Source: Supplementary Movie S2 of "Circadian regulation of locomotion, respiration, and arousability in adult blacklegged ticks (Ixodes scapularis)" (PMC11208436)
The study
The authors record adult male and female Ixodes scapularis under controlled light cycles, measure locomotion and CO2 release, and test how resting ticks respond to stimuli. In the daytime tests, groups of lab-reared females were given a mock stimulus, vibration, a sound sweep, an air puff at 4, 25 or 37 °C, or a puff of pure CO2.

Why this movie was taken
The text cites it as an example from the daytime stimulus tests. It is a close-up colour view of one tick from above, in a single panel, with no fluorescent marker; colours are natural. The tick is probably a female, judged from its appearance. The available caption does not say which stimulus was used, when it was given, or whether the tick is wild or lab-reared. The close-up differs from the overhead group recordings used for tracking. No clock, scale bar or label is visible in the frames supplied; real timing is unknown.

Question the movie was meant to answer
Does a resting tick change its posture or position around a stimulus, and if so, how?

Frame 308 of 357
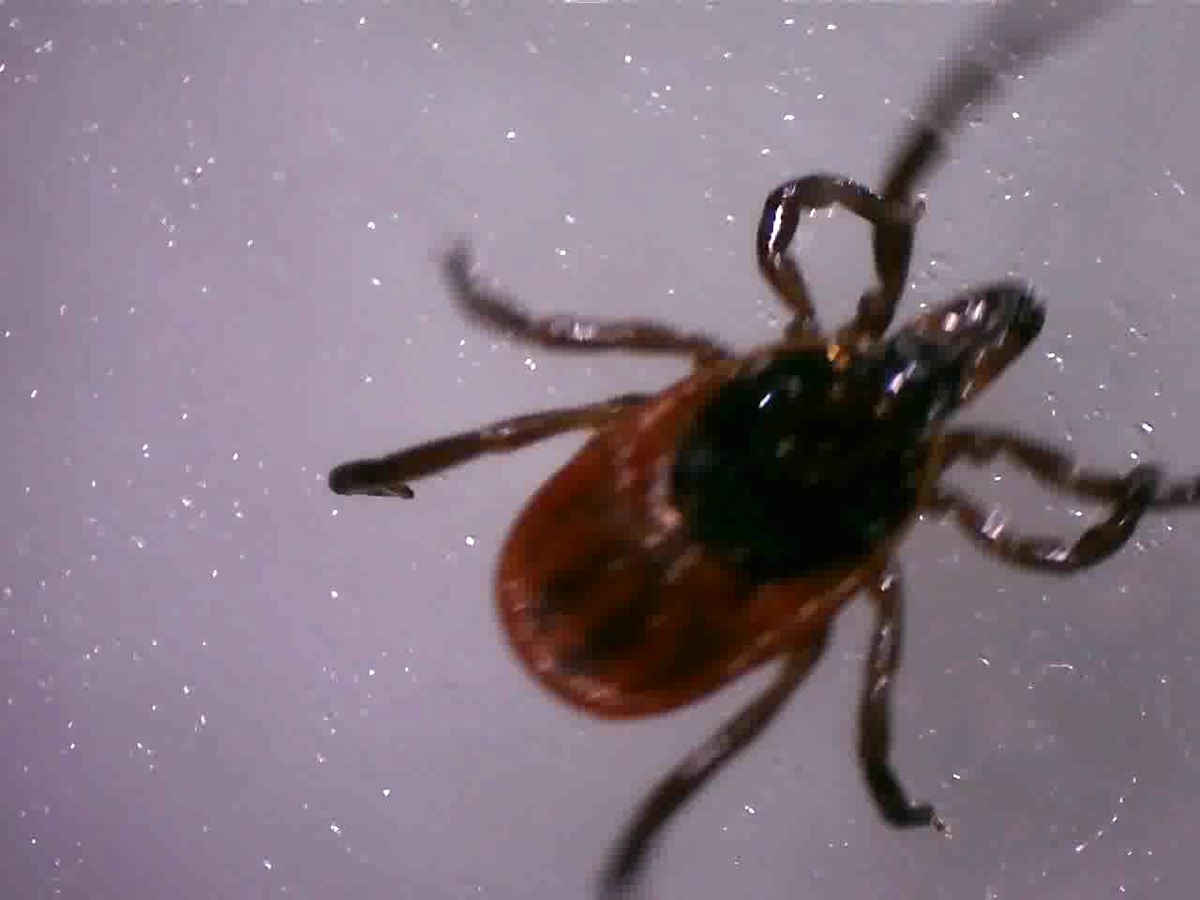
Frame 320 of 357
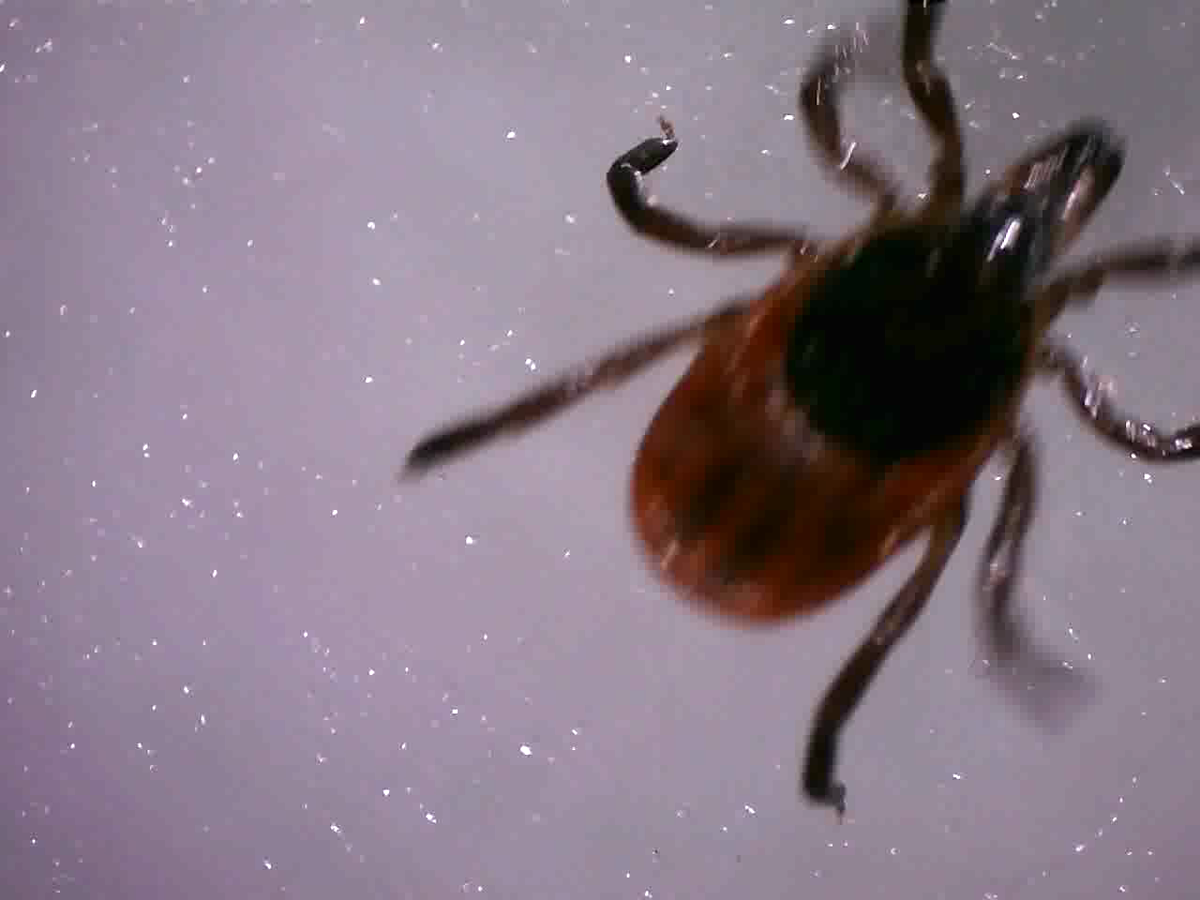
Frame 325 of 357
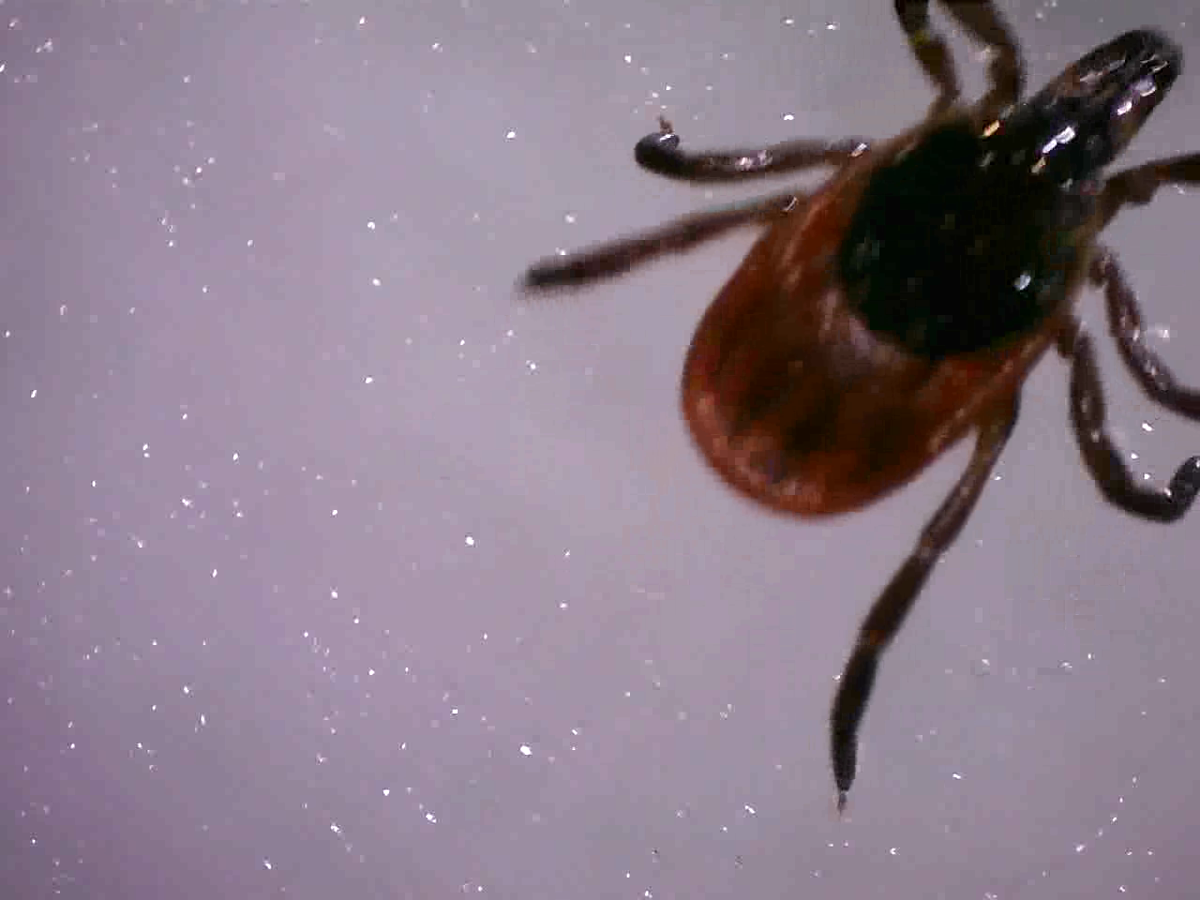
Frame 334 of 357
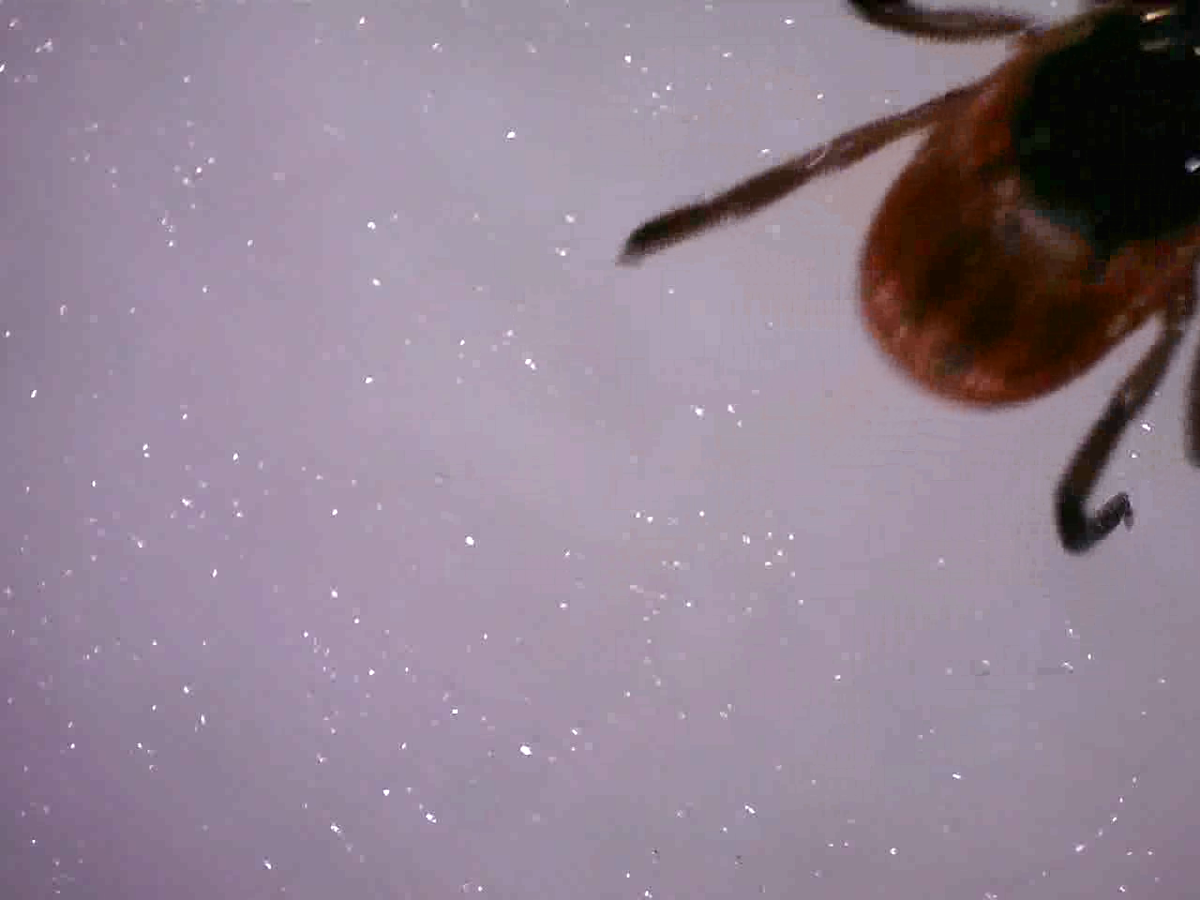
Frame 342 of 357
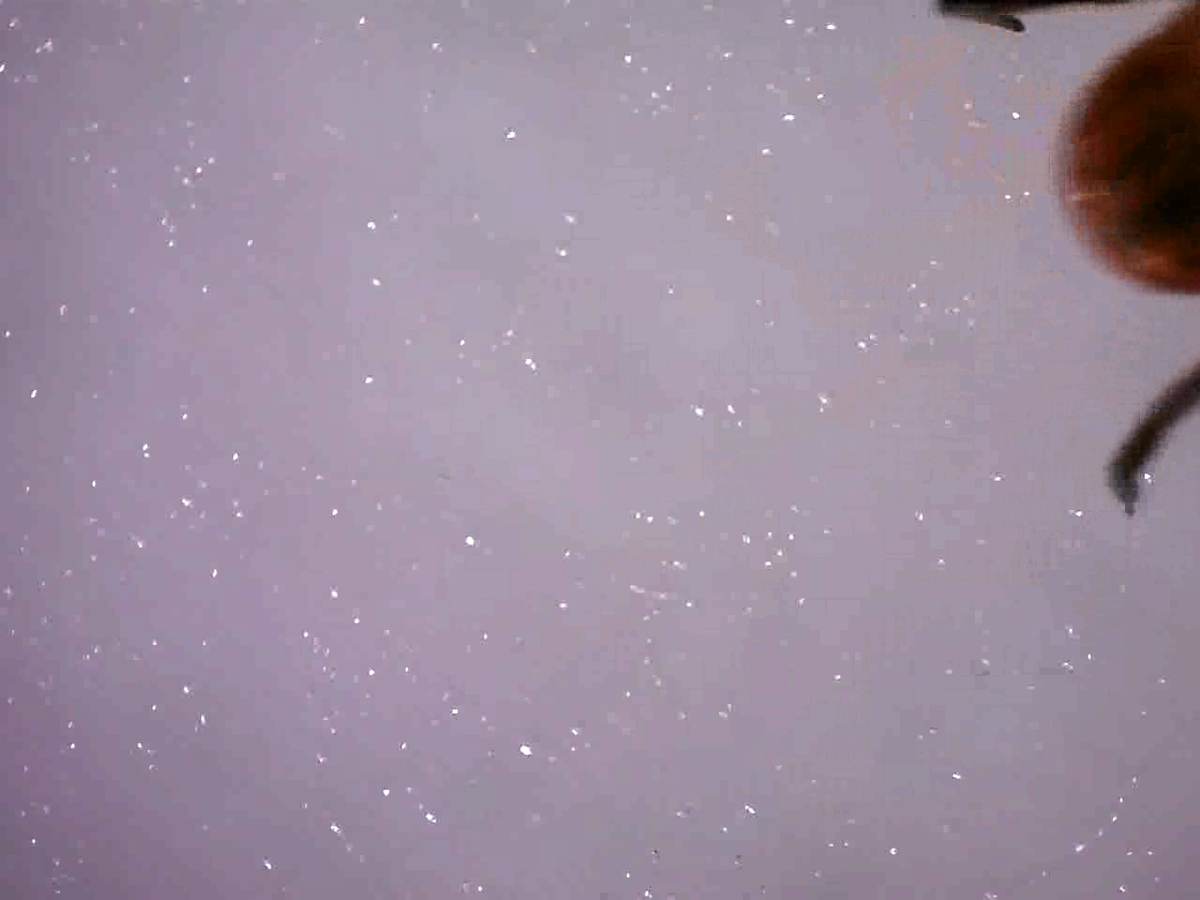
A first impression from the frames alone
The tick appears to walk as a six-legged animal with an alternating tripod, using the forelegs as feelers. Seen: left 3, right 4 and right 2 tend to swing together, while left 2, left 4 and right 3 form the other set. Each set has the middle walking leg of one side and the front and rear walking legs of the other, which is the tripod arrangement known from insects. The forelegs stay raised and spread through the turn and do not visibly take steps. Inference: an aroused tick may remove leg pair 1 from locomotion and run a six-leg gait, keeping the Haller's organs free to sample. The front legs leave the view early, so only a few cycles support this.

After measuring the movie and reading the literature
Walking tick steps like an insect, briefly
For about one and a half steps, a breath-woken female tick moves her three rear leg pairs in alternating threes, but her front feet leave the picture as walking starts and a male in the companion movie does put a front foot down, so a true six-legged walk is not shown.

The test this claim needs, foreleg footfalls in the same walking female, cannot be run: her front feet leave the picture at about frames 308-312, just as forward walking begins. What follows is therefore narrower than the first reader's proposal.

The movie shows a sleeping female Ixodes scapularis woken by breath (legend). She spreads her forelegs, turns and walks out of view. While she walks, her three rear leg pairs alternate in threes. Left 3, right 4 and right 2 swing at about frames 307-314; left 2, right 3 and left 4 at 317-326; the first set again at 327-333; left 4 alone at 335-339. All 10 of 10 visible swings fit, seven followed by tip position and three by eye. This is one animal and about one and a half strides. The order is not perfect: right 4 may still be settling as the second set lifts, and left 4 lifts late. The slow turn just before is not tripod.

Whether the forelegs are taken out of walking cannot be told. No front foot of the female is seen to plant, and left 1 is mostly raised. One left 1 sweep, at 306-310, coincides with the set it would belong to in an eight-legged tetrapod, but another, at 299-300, falls in the turn, and right 1 also moves outside its set.

The companion movie adds one firm fact. In a second male, walking through view, a foreleg claw stays within one pixel in frames 423-426 while the body moves about 126 pixels, then lifts. A walking tick can put a front foot down. This is one stance in one male, and load is not measured. His raised foreleg is not clearly tied to the step rhythm: only one of three sweeps overlaps the swing of left 3 well.

The simplest reading, inferred and not shown, is ordinary arachnid coordination with the front pair often lifted, since a tetrapod without pair 1 is a tripod. A temporary six-leg gait is not excluded. Sensory purpose and any effect of arousal are untested.

The source paper reports waving and then walking and pictures a walking pose with extended forelegs; I found no gait analysis in its passages or in Figs 3 and 4. Foreleg reaching during walking is already published for this species, the tripod for six-legged mite larvae, and tetrapods in spiders wrongly thought six-legged. What is left is a short swing order for one adult tick.

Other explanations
1. Six-leg gait with pair 1 free of the step cycle while raised (first reader): for, no planted foreleg seen in the female, clean rear tripods, and variable foreleg phase in both animals; against, one foreleg stance in a walking male, and the female's forelegs are out of view when it matters. About 0.25 as a temporary state; not excluded. 
2. Chance or transitional stepping, no stable gait: for, about 1.5 strides and a non-tripod turn just before; against, 10/10 swings in the predicted sets. About 0.10. 
3. Video artefact: no repeats or splices in the walk; a swing lasts 6-9 frames, so aliasing is unlikely. Under 0.02. 
4. Gait specific to breath or arousal: compatible with any of these and untestable, as no undisturbed close-up walk exists among the two movies.

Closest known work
Nearest: PMC8876853 (opened by passages), same species: 'all ticks frequently performed reaching by moving their forelegs up and down both during walking and during stops'. Same foreleg use; no leg-phase analysis. PMC12672789 (opened by passages): six-legged mite larvae walk with an insect tripod, footfalls plotted; differs in having no fourth leg pair. PMC5524487 (opened by passages): jumping spiders use alternating tetrapods; ant mimics thought to walk on six legs use eight; whip spiders, vinegaroons and harvestmen are named as walking on six with a sensory pair. Same logic and pitfall, other arachnids. PMC5536051 (opened by passages): tick leg 1 carries Haller's organ and is also used for walking; no gait. PMC11208436 (source). What is left as new: only the swing order of legs 2-4 in one adult female over about 1.5 strides. Eight searches found no adult tick footfall analysis, but cover only titles and abstracts of openly licensed papers.

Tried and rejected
Idea that raised forelegs keep tetrapod phase: came out weak, 1 of 3 male sweeps overlapping L3 well, and extra foreleg movements in the female outside the predicted set. Preceding turn as tripod: rejected. A possible earlier stance of the male's foreleg at about 413-417 lies near the edge of my crop and is unresolved. S1's first male: L1 tip keeps moving and is aloft in 476-483, so no foreleg stance there. Automatic body fit failed after about frame 326; heading was held fixed and sheets used. Tips of L1, R1, L2 and R2 could not be tracked automatically where legs overlap. Splices and repeats: none in the walk.

